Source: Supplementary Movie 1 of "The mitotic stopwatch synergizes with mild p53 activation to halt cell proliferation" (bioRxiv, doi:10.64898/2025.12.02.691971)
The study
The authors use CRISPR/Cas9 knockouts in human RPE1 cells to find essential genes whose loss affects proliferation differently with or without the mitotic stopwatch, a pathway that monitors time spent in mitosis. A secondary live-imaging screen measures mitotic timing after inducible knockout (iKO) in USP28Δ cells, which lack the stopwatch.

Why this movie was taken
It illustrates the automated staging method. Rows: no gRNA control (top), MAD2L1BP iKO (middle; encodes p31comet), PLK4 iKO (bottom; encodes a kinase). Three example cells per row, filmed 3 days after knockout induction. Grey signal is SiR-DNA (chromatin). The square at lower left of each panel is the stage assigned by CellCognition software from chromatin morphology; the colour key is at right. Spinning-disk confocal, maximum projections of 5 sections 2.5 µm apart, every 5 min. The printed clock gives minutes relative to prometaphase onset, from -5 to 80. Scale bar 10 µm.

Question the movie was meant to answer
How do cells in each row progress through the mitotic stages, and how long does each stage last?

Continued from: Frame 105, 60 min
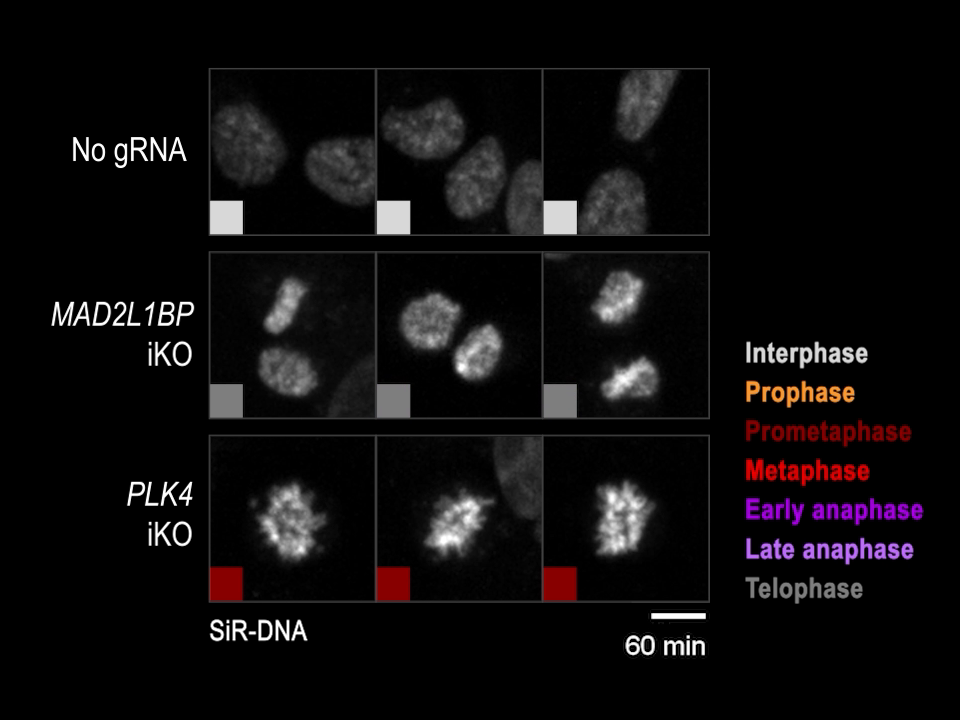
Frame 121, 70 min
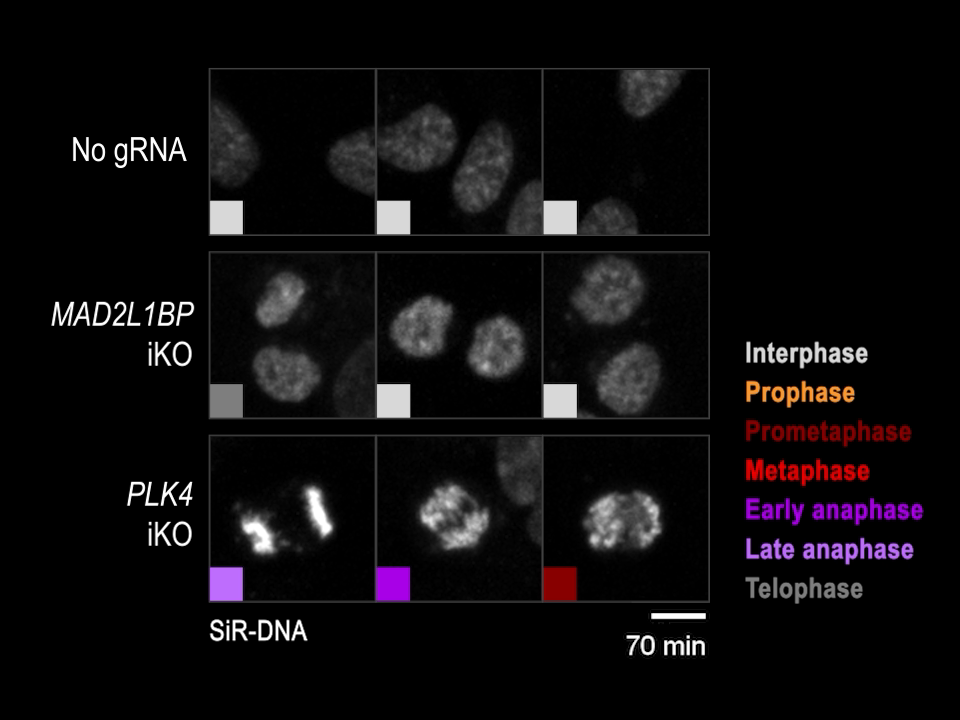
The PLK4 cells have finally built bipolar spindles, and at least two have entered anaphase after 65-70 min, against about 20 min in control. The second cell's band tightened by 65 min before its sisters began parting, so the bands at 60 min were indeed early bipolar organization. At about 6 µm across, that band was as narrow as control plates at 10 min, so this cell probably passed through a brief metaphase that the classifier still called prometaphase. The first drew its cluster into a broader band by 65 min, then reached chromatid sets about 12 µm apart within 5 min, so anaphase is fast once APC/C is released; the delay lies before it, probably in spindle assembly. In other acentrosomal human cells, spindles likewise start monopolar and the checkpoint buys time for bipolarity (PMC11296703).

In the first cell, the small body on the pole side of one set has probably accompanied the chromosomes since before mitosis, which suits a micronucleus better than a lagging chromosome. Fainter specks between the sets could be lagging chromatin. Strands linking the second's sets may be trailing arms or bridges. The third has formed two lobes joined at their edges, but is still called prometaphase; early anaphase or an open ring would fit.

The second and third MAD2L1BP cells reach interphase 20-30 min after anaphase onset, about as fast as control. The first remains telophase, perhaps because one daughter looks compact when tilted.

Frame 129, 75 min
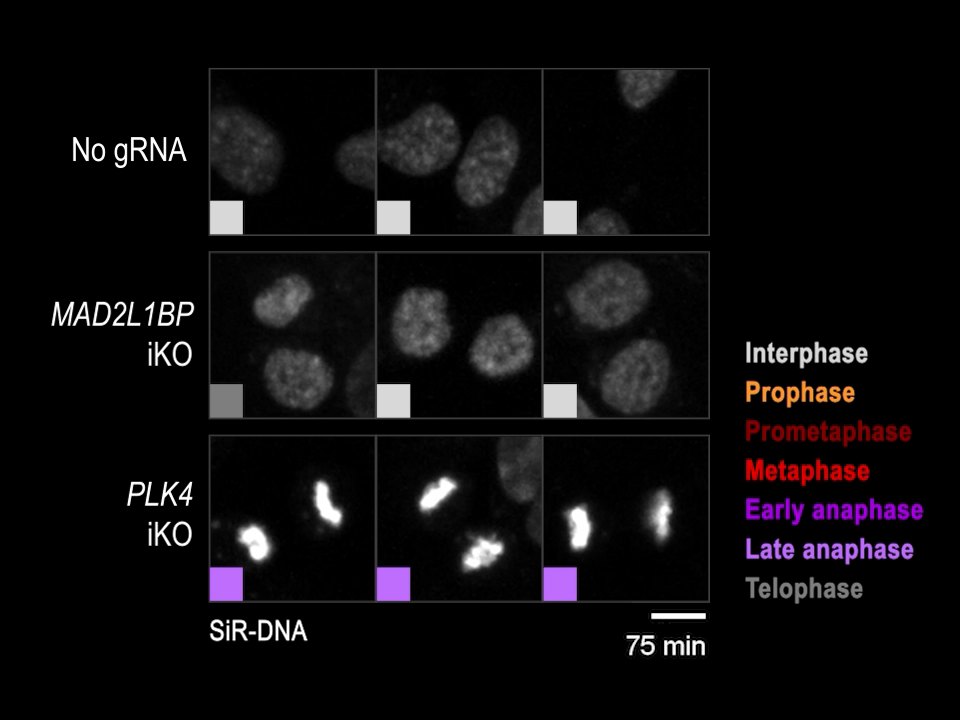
All three PLK4 cells are now pulling their sister chromatids apart at about the control pace, so once formed, their late spindles segregate chromatin effectively, even if centrosome number is reduced. The second and third cells' sets go from about 7 to 14-16 µm apart in 5 min. The third cell's two lobes at 70 min were therefore almost certainly early anaphase, making its prometaphase label a misclassification. The PLK4 delay thus lies before anaphase, probably while poles separate and kinetochores attach, with the checkpoint intact.

The second cell's connecting strands have parted, so they were probably trailing arms rather than bridges; a few still point inward from one set. The first cell's sets have compacted, and most of the faint chromatin between them has gone, leaving a faint speck inside one set. Any lagging chromatin has probably rejoined a set, though miscounted chromosomes would be invisible here. A small body still lies on the outer, pole side of the other set; it is probably the one that has stayed apart throughout, and so may be inherited as a micronucleus.

The MAD2L1BP daughter nuclei keep enlarging and dimming; the first pair is still called telophase, with one nucleus remaining compact, so its exit may be slightly slower.

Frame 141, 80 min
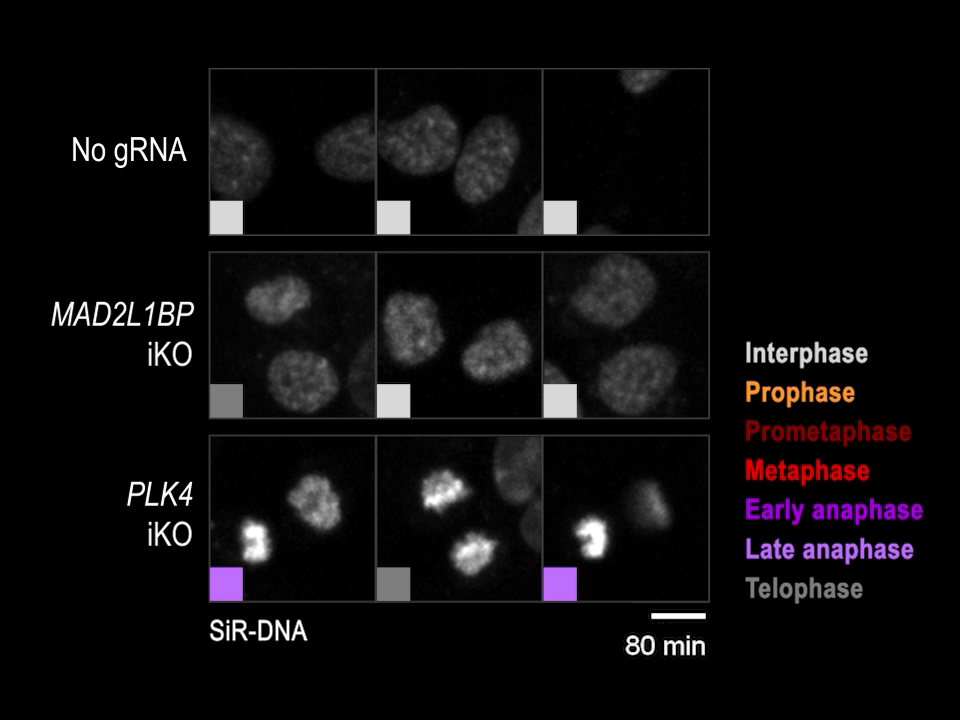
The PLK4 cells are now beginning mitotic exit at about the control pace, so centriole loss has mainly lengthened the time before anaphase. The second cell's chromatid bars have broadened into granular masses called telophase, 10-15 min after anaphase onset. The first has one loosened set and one compact, curved bar, so the late-anaphase label probably reflects daughters viewed at different tilts. The third has a dense C-shaped set; its sister's blur probably means it left the imaged depth, not that it decondensed faster. The sets lie 1-2 µm closer, as in the other rows after segregation.

The first MAD2L1BP pair is still called telophase, with one nucleus compact and indented, while the other daughters stay in interphase.

Anaphase thus began near 20 min in control, 40-50 without p31comet and 65-70 without PLK4. In other RPE1 work, mitoses of 60-150 min raise p21 and lengthen the daughters' G1, longer ones arrest them, and delays add up over successive cycles (PMC12550545). Delays like those of the PLK4 cells would fall in that graded range where USP28 is present, and repetition could matter more than any single one.

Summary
Mitosis depends on two linked steps: a bipolar spindle must attach every chromosome, then the checkpoint must be silenced so that APC/C can release sister chromatids. All nine cells entered prometaphase at 0 min. Control cells aligned by 5-10 min, began anaphase near 20 min, reached telophase by 35 min and were called interphase by 50 min. MAD2L1BP cells aligned just as fast but held their plates until 40-50 min. Those plates were soon at least as thin as control plates just before anaphase, as expected if alignment is normal and checkpoint complexes are dismantled slowly without p31comet. They then separated and began decondensing at a near-control pace. PLK4 cells instead kept chromosomes in rosettes, arcs and clusters for about an hour, probably around poorly separated poles. Band-like organization appeared around 60 min, anaphase followed at 65-70 min, and decondensation had begun in some daughters by 80 min. The two losses therefore delay anaphase by different routes, but neither prevents it. Checkpoint proteins and spindles were unlabelled, so these mechanisms are inferred.

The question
The movie answers this clearly for these nine cells, but only partly for the populations. By label, control cells spent about 5-10 min in prometaphase, 10-15 in metaphase, 15 in anaphase and 15 in telophase. MAD2L1BP cells had similar prometaphase and 10-15 min of anaphase, but 30-45 min of metaphase; telophase lasted about 10 min in two cells and at least 25 in the first. PLK4 cells spent 65-70 min before anaphase with no metaphase called, although the second formed a plate-like band at 65 min; telophase is unfinished. The 10 and 45 min frames show the different blocks best; 20, 70 and 80 min show the exits. Five-minute sampling, occasional misclassification and three chosen cells per row limit precision.

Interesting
First, PLK4 cells reach anaphase without a called metaphase, soon after band-like shapes appear (60-70 min). The second cell's band at 65 min is as narrow as early control plates, so at least one brief metaphase was probably missed by the classifier; the checkpoint may be satisfied quickly once poles separate. The late transition is clear, its cause uncertain. Image tubulin, centrin and MAD2 every minute.

Second, the first MAD2L1BP cell's daughters differ: one nucleus is still compact and indented at 80 min while its sister is round and dimmer. Their total SiR-DNA signals differ by only about 10-15%, so a large missegregation is unlikely; uneven nuclear reassembly or tilt fits better, though one or two chromosomes could be missed. Confidence is low with one cell. Track lamin and nuclear import in 3D, and count chromosomes in many pairs.

Third, a small chromatin body, about 1% of the cell's SiR-DNA signal, lies outside the first PLK4 nucleus before mitosis and stays beside the cluster until anaphase. It could be a micronucleus from an earlier faulty division that never joins the spindle, or an unattached fragment; an uptake spot of dye is also possible. Confidence is low with one cell. Label kinetochores, MAD1 and lamin, and compare how often such bodies persist in control and PLK4 cells.

